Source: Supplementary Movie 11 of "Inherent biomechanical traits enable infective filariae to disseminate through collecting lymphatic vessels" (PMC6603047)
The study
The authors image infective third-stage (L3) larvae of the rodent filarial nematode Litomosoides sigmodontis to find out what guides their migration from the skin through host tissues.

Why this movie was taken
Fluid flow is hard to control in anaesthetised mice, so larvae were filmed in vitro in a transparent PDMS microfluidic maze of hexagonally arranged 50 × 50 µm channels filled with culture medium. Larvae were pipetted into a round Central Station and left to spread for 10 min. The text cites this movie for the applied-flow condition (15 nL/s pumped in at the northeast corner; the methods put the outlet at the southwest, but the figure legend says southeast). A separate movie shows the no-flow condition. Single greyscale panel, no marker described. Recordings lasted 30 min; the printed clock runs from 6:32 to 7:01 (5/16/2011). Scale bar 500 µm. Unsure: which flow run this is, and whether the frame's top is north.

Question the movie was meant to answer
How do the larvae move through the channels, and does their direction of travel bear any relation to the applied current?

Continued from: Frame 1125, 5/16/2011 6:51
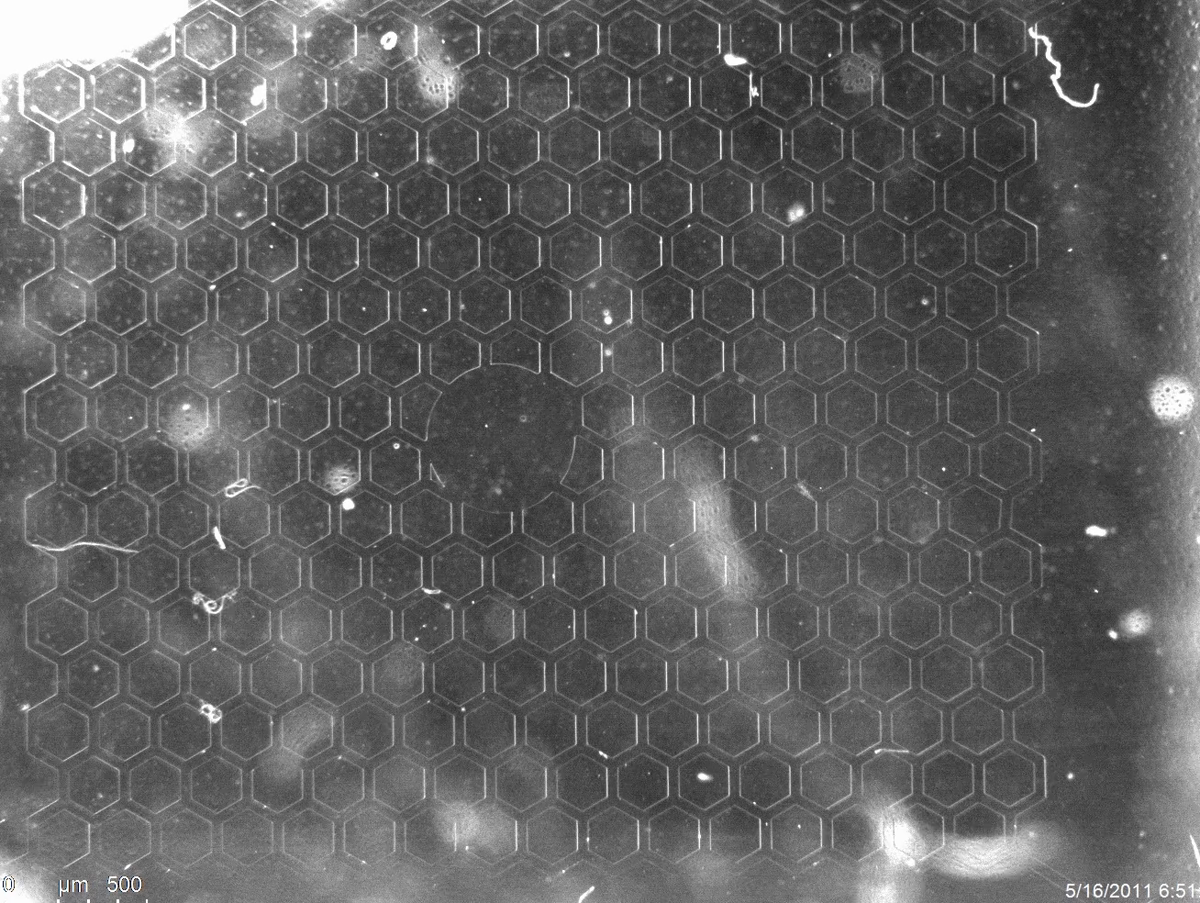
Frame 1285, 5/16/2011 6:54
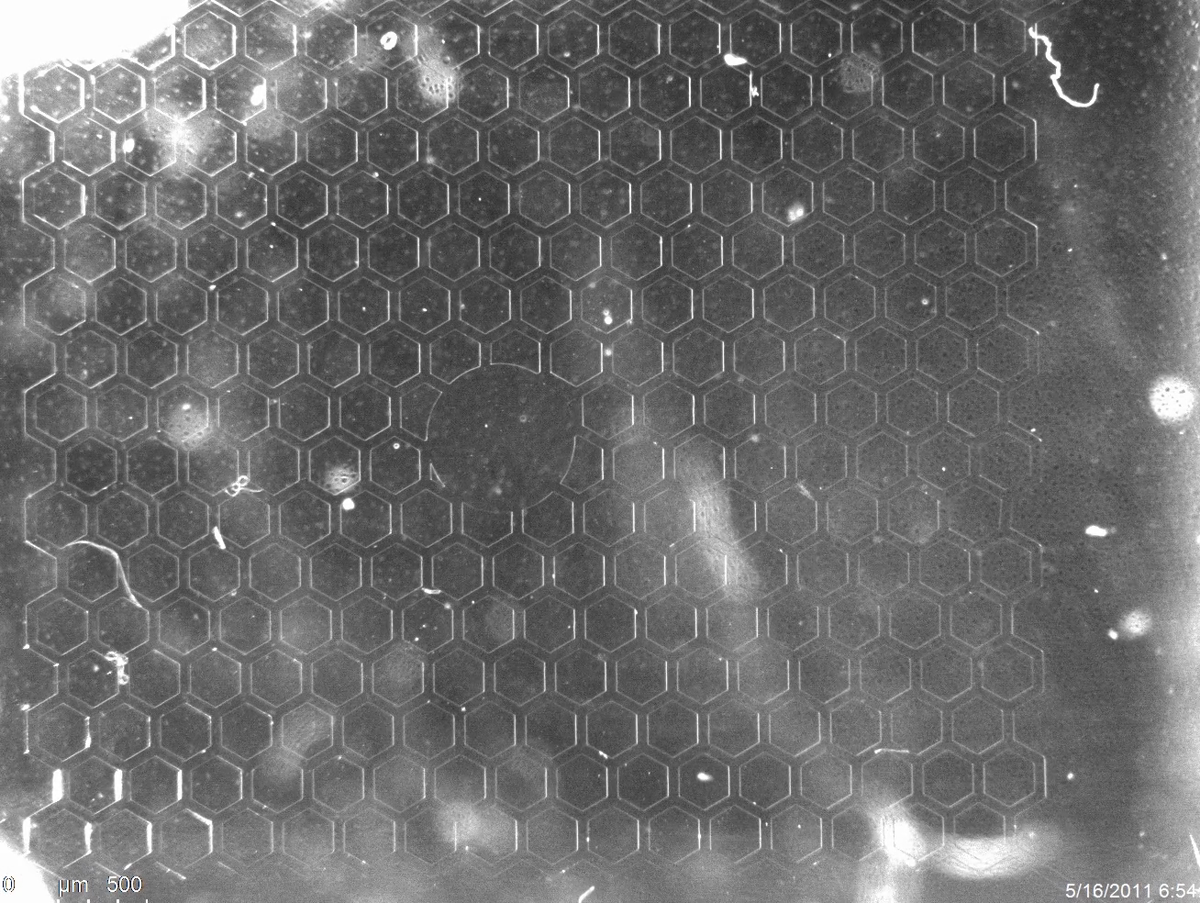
The nearly straight larva moves again after minutes without travel. Late in 6:52, within about 3 s, it swings its right part around a post into the channel below, and its left end follows by about half a post-width. It then holds that new curve. This rightward, downward shift opposes its earlier leftward slide, so a constant leftward drift can't be its only driver. A crawling neighbour reaches it and coils against its right end in the seconds before the shift, so a push from that neighbour is the likeliest cause, though its own muscle or a local flow change is also possible. Stray brightness builds in the lower-left corner again, as in earlier cycles, and gives no reason to suspect the flow.

The neighbour folds and stretches left, doubles back past that larva's end, and finishes about one and a half posts left and one row down. The lowest larva unfolds down and left, then disappears, probably out of view. The larva above the rod loops down beside it and returns. Two active larvae thus share a down-left lean, but the detours show active search, not simple transport.

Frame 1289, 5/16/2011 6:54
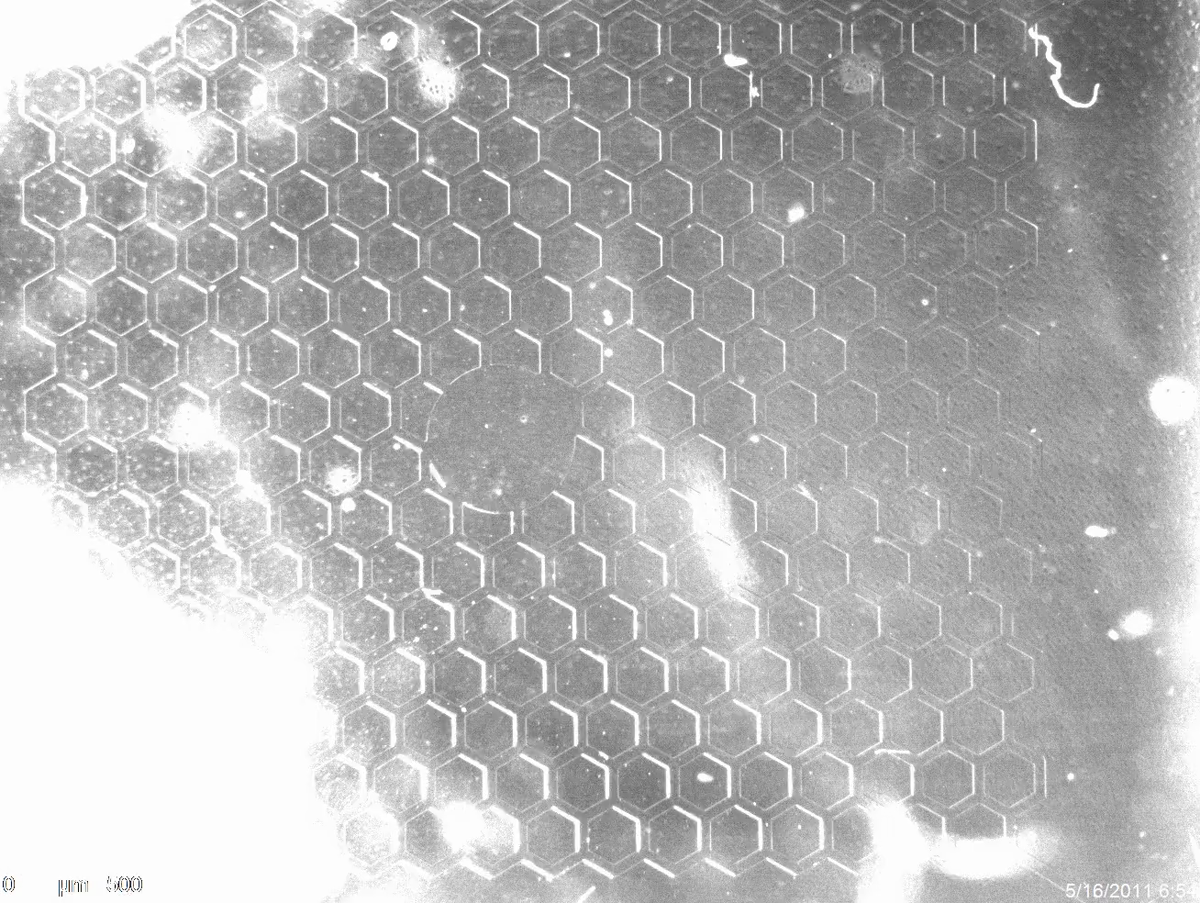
Only one larva can still be followed, and it seems to have reshaped almost in place. The larva above the rod was a small knot of loops with one end free. It now appears to be a shorter, denser body packed obliquely into the adjoining channel, less than half a post-width from where it was. That would fit its body-wall muscles folding it against the channel walls, as in earlier concertina bouts, but glare blurs its outline and makes this posture only probable.

Glare hides the nearly straight larva and its coiling neighbour, so their disappearance says nothing about movement, and I can't tell whether the bent larva keeps its new curve. No larva shows a heading, so this interval adds no evidence about the current.

The whole field brightens and the lit faces of posts switch together, as each time the stray light has cleared before, so this is an imaging event rather than one in the channels.

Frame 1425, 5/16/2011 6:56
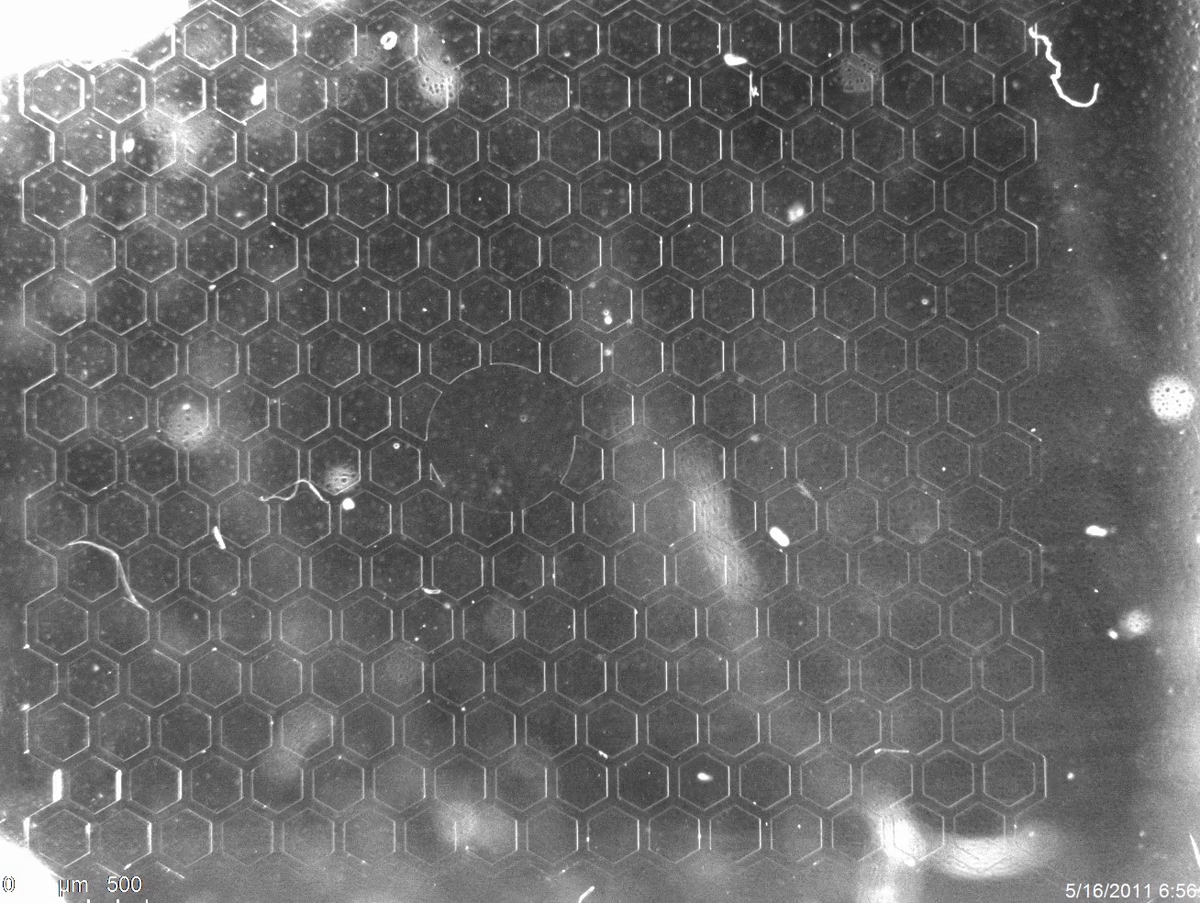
The two active larvae crawl in different directions while the nearly straight larva stays anchored, so a uniform current still can't account for their travel. The larva above the rod stretches, drops beside the rod, crosses to the right below it and climbs back to the bubble. Having backed off left, it folds into a tight knot, loosens and extends along its channel, ending nearly one post-width right of where it began. This again shows body-wall bending turned into modest travel with detours.

As the glare clears, a second larva reappears in the lower left, the neighbour of the nearly straight larva. It unfolds down and right by over a row, packs and loosens its folds there for about a minute, then turns back left and drops toward the maze's bottom edge, two to three rows below its start and almost directly under it. It is absent at the end, either out of view or hidden by the remaining corner glare.

The nearly straight larva has kept its new curve, so its earlier shift was a brief episode rather than resumed crawling.

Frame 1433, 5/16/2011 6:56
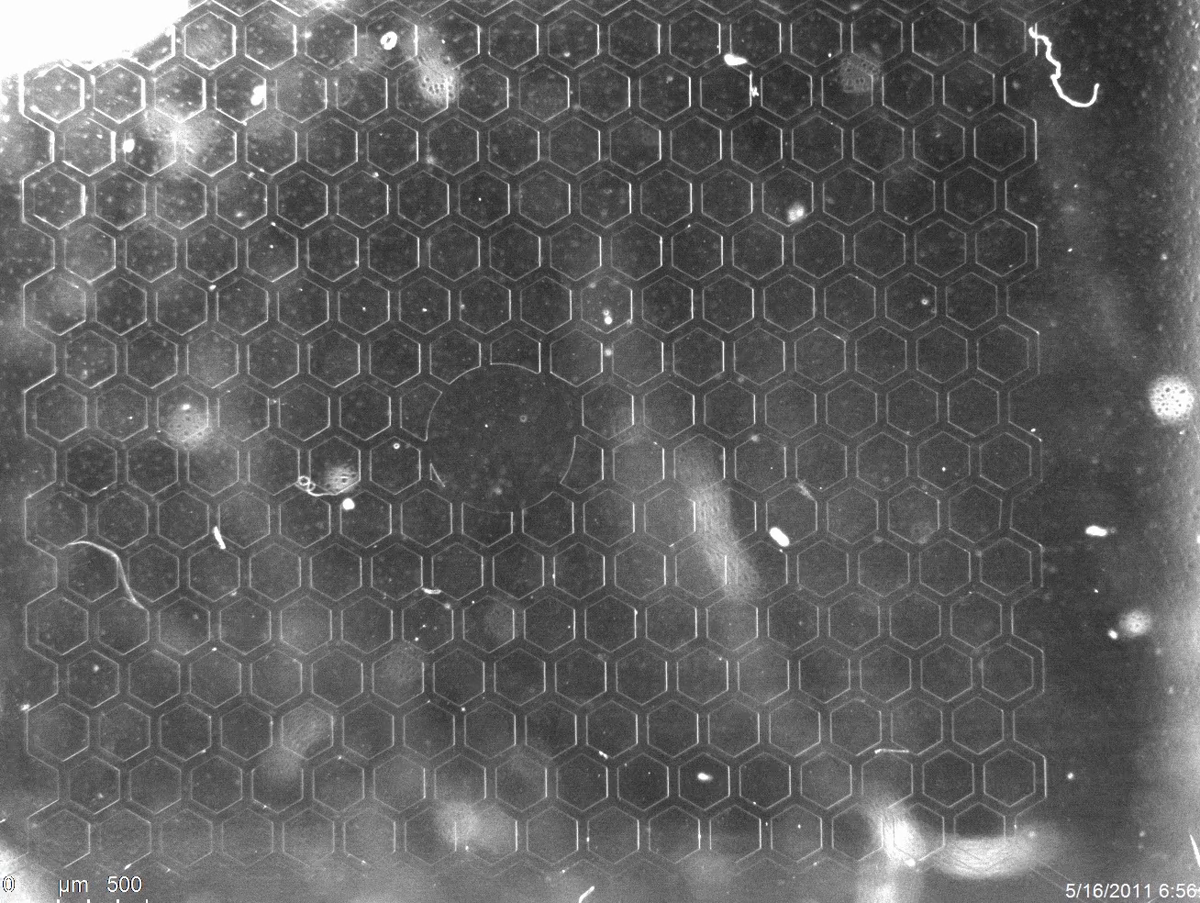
The one larva still visibly active shortens by folding its trailing part while the rest advances, as in the earlier concertina bouts. Beside the bubble, it starts as a loose wave stretched along its channel, gathers into tighter bends, and ends with two small loops at its left end. The remainder lies smoothly against the lower wall of the bubble's post. Both ends shift right, the left by just over half a post-width and the right by somewhat less. Body-wall muscle probably makes the bends, with the looped part perhaps bracing the larva, though which end is the head can't be seen. A small rightward gain by one animal says little about the current.

The nearly straight larva keeps its curve and position, so nothing here dislodges it. With the corner glare nearly gone, no second larva appears at the maze's bottom edge, so it most likely left the view rather than being hidden.

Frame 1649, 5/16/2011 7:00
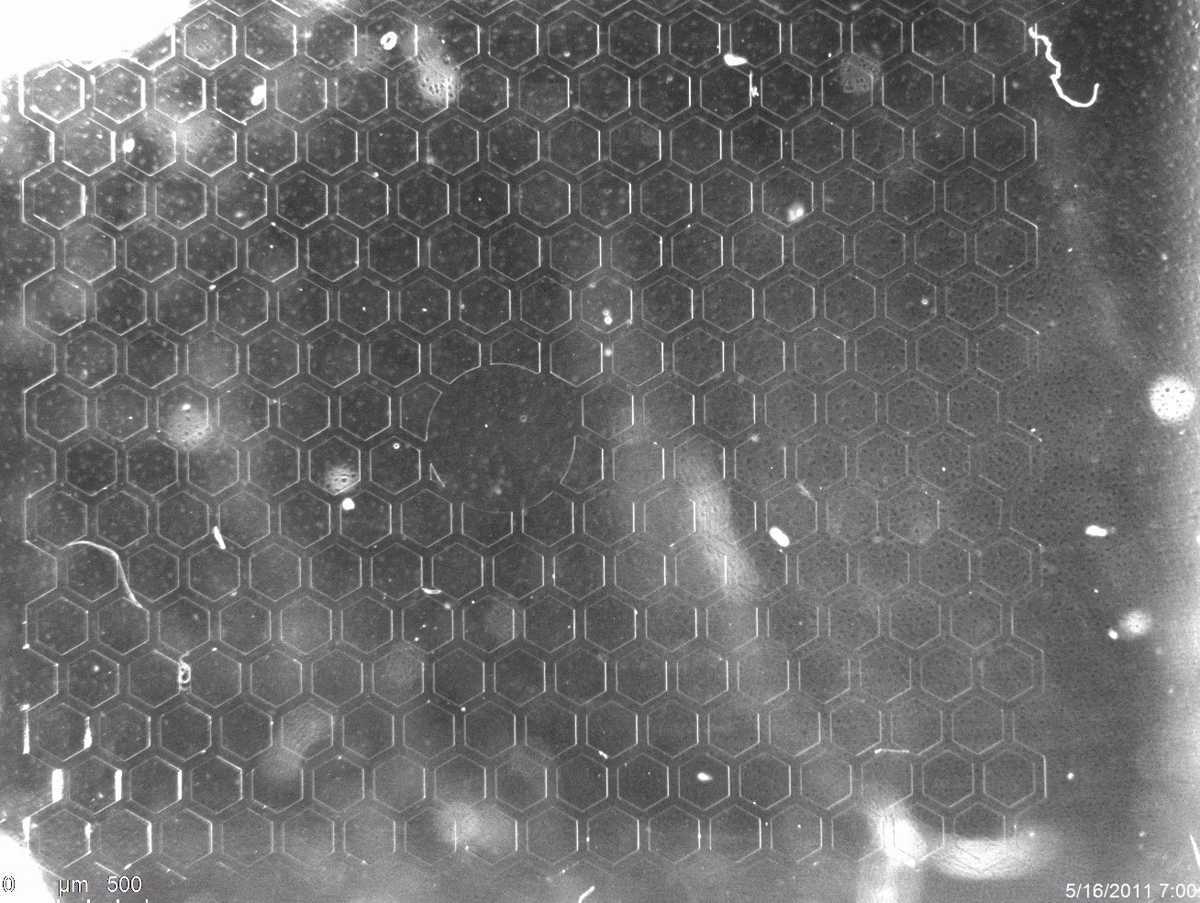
The one larva still visibly active changes course, and short-term search gives way to a sustained left-and-down run. It first stretches as a loose wave to the right of the bubble, about a post-width farther on, then reverses past its starting point. It arches over a post beside the rod and descends by bunching and extending, ending coiled about two post-widths left and three to four rows below where it began, a little over 0.9 mm away. This sequence again points to body-wall muscle driving the travel, though current could favour the direction kept.

The nearly straight larva stays anchored as its neighbour passes nearby, so any flow there doesn't dislodge it.

Several earlier larvae also headed toward the lower left before disappearing, and the fastest shifts seen so far went left or down-left. My judgement of "at most a weak bias" therefore undervalued the cumulative trend. That would be downstream if the top is north and the outlet southwest, but flow direction is still unconfirmed and one wall-guided route could produce the slow runs too.

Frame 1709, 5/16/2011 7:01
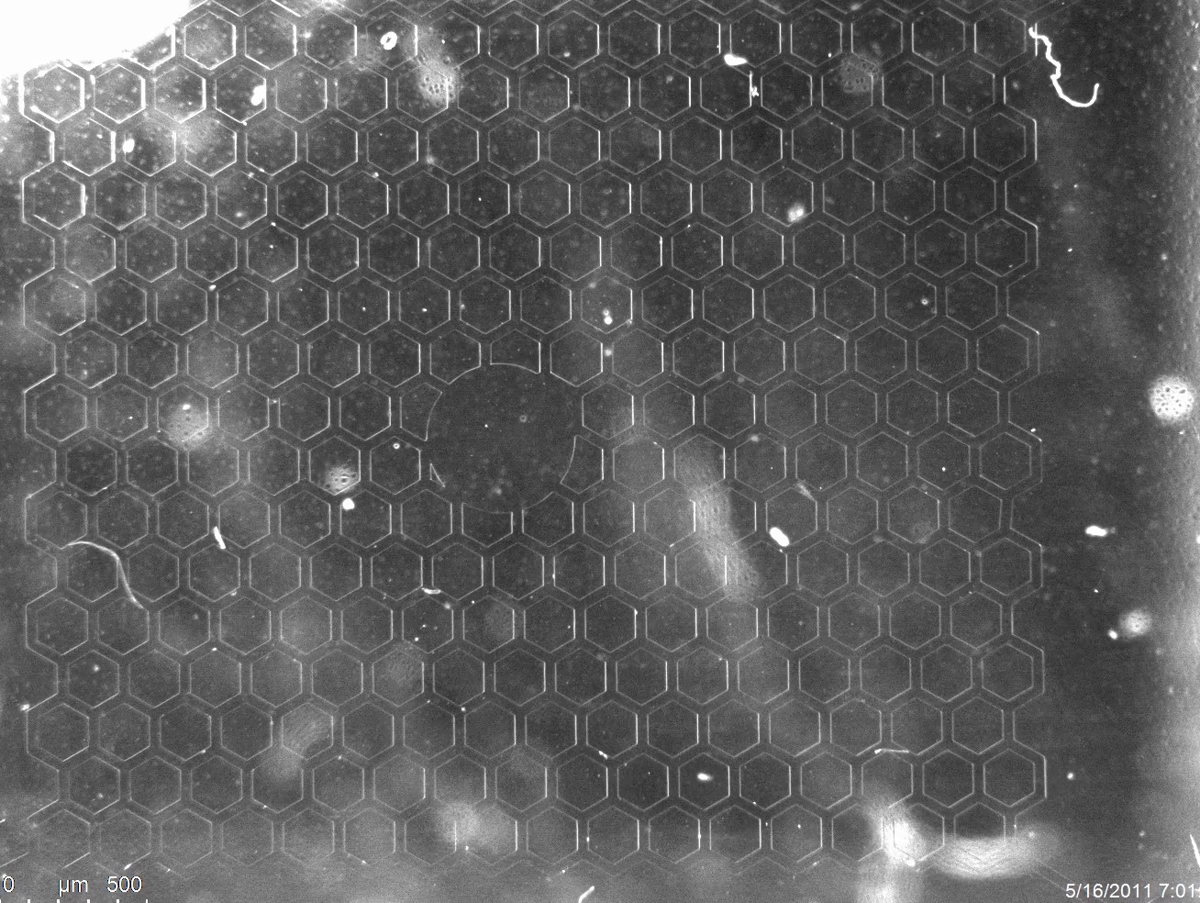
The last visibly active larva keeps its left-and-down run, unfolding from its coil into a stretched wave, bunching again and ending folded about one and a half post-widths left and under a row lower. There it contracts into a tight ball for several seconds, then vanishes within 3 s, still about a post-width from the maze's left edge and with no glare to hide it. Its exit isn't seen, but a ball with little wall contact could have been swept away by current.

Its roughly 0.4 mm in under a minute before that is crawling pace. If 15 nL/s were shared evenly among about 17 channels, fluid would average a few hundred µm/s, so simple carriage should be much faster. The nearly straight larva stays anchored.

The cumulative picture is of self-propelled search with frequent reversals, net progress to the left, and rare fast shifts toward the left or lower left by larvae in the open chamber or balled up. That suggests current running that way. It is downstream if the top is north and the outlet southwest, but not clearly so if it is southeast. Tracer particles or a confirmed orientation would settle it.

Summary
*Litomosoides sigmodontis* L3 larvae appear to move by body-wall bending. They pack folds against the channel walls, probably as a brace, then straighten and choose a route at the next junction. At 6:32 eight larvae are visible, four of them right of Central Station. From 6:32 to 6:42 they search with repeated climbs, descents and reversals, yet all shift leftward overall. By 6:45 none is visible right of the station; four active larvae are in view on the left and a fifth is probably hidden in the upper-left glare. One then runs about 1 mm right (6:45–6:48) and most of the way back (6:48–6:51), so larvae can travel both ways along one axis. Most were last seen near the left or lower-left margin; one was probably swept out there around 6:38. By 7:01 only one nearly straight larva remains. It slid left about 2.5 mm by 6:39, stopped at the maze's left margin, and shifted slightly back late in 6:52, just after a neighbour coiled against it.

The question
Partly. Within the channels the larvae crawl actively, typically about 15 µm/s with reversals, whereas mean fluid speed, if shared evenly among about 17 channels, would be a few hundred µm/s. Simple carriage is therefore unlikely there. Two things point to a current toward the left or lower left. First, active larvae drift on average about 2 µm/s left and under 1 µm/s down. In Supplementary Movie 12, a companion maze movie that I take to be the no-flow run, the same tracking finds no mean drift, larvae remain on both sides for 30 min, and one or more is in the station in nearly 90% of frames (under 10% here). Second, the fastest shifts, about 75–140 µm/s, all go left or down-left, by larvae crossing the open station (6:40, 6:42–6:43) or balled up near the lower-left edge (6:38). So larvae probably end up downstream because current displaces them when they are poorly braced, with no clear sign that they steer by it. This fits a southwest outlet if the top is north; with a southeast outlet, left would not be downstream. Flow is never visible, few animals are tracked, identities are lost in overlaps, and the companion movie's condition is inferred.

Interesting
The nearly straight larva slid for minutes in jumps with little bending, then stayed at the margin while others crawled. It could be quiescent or dead, carried with sticking, or crawling shallowly. I favour drift with sticking, at moderate confidence, because its one rightward shift followed contact with a neighbour. Heat-killed larvae and tracer beads in the same flow would test this.

Active larvae alternate near-stationary folding (6:48, 6:51) with runs of about 1 mm. This could be a local-search and run strategy suited to branching vessels, with folds also serving as an anchor against flow. *C. elegans* likewise gains speed from posts to push on and swims poorly in open liquid [PMC2430527]. I am confident of the alternation but not of its control. Channels of different width could test the role of wall contact in holding position.

Larvae met, overlapped and parted repeatedly (6:37–6:45), suggesting contact is incidental and attraction weak or absent. My confidence is moderate, given the few encounters. Comparing contact durations with simulated random walkers in the same maze, at several worm densities, would test it.

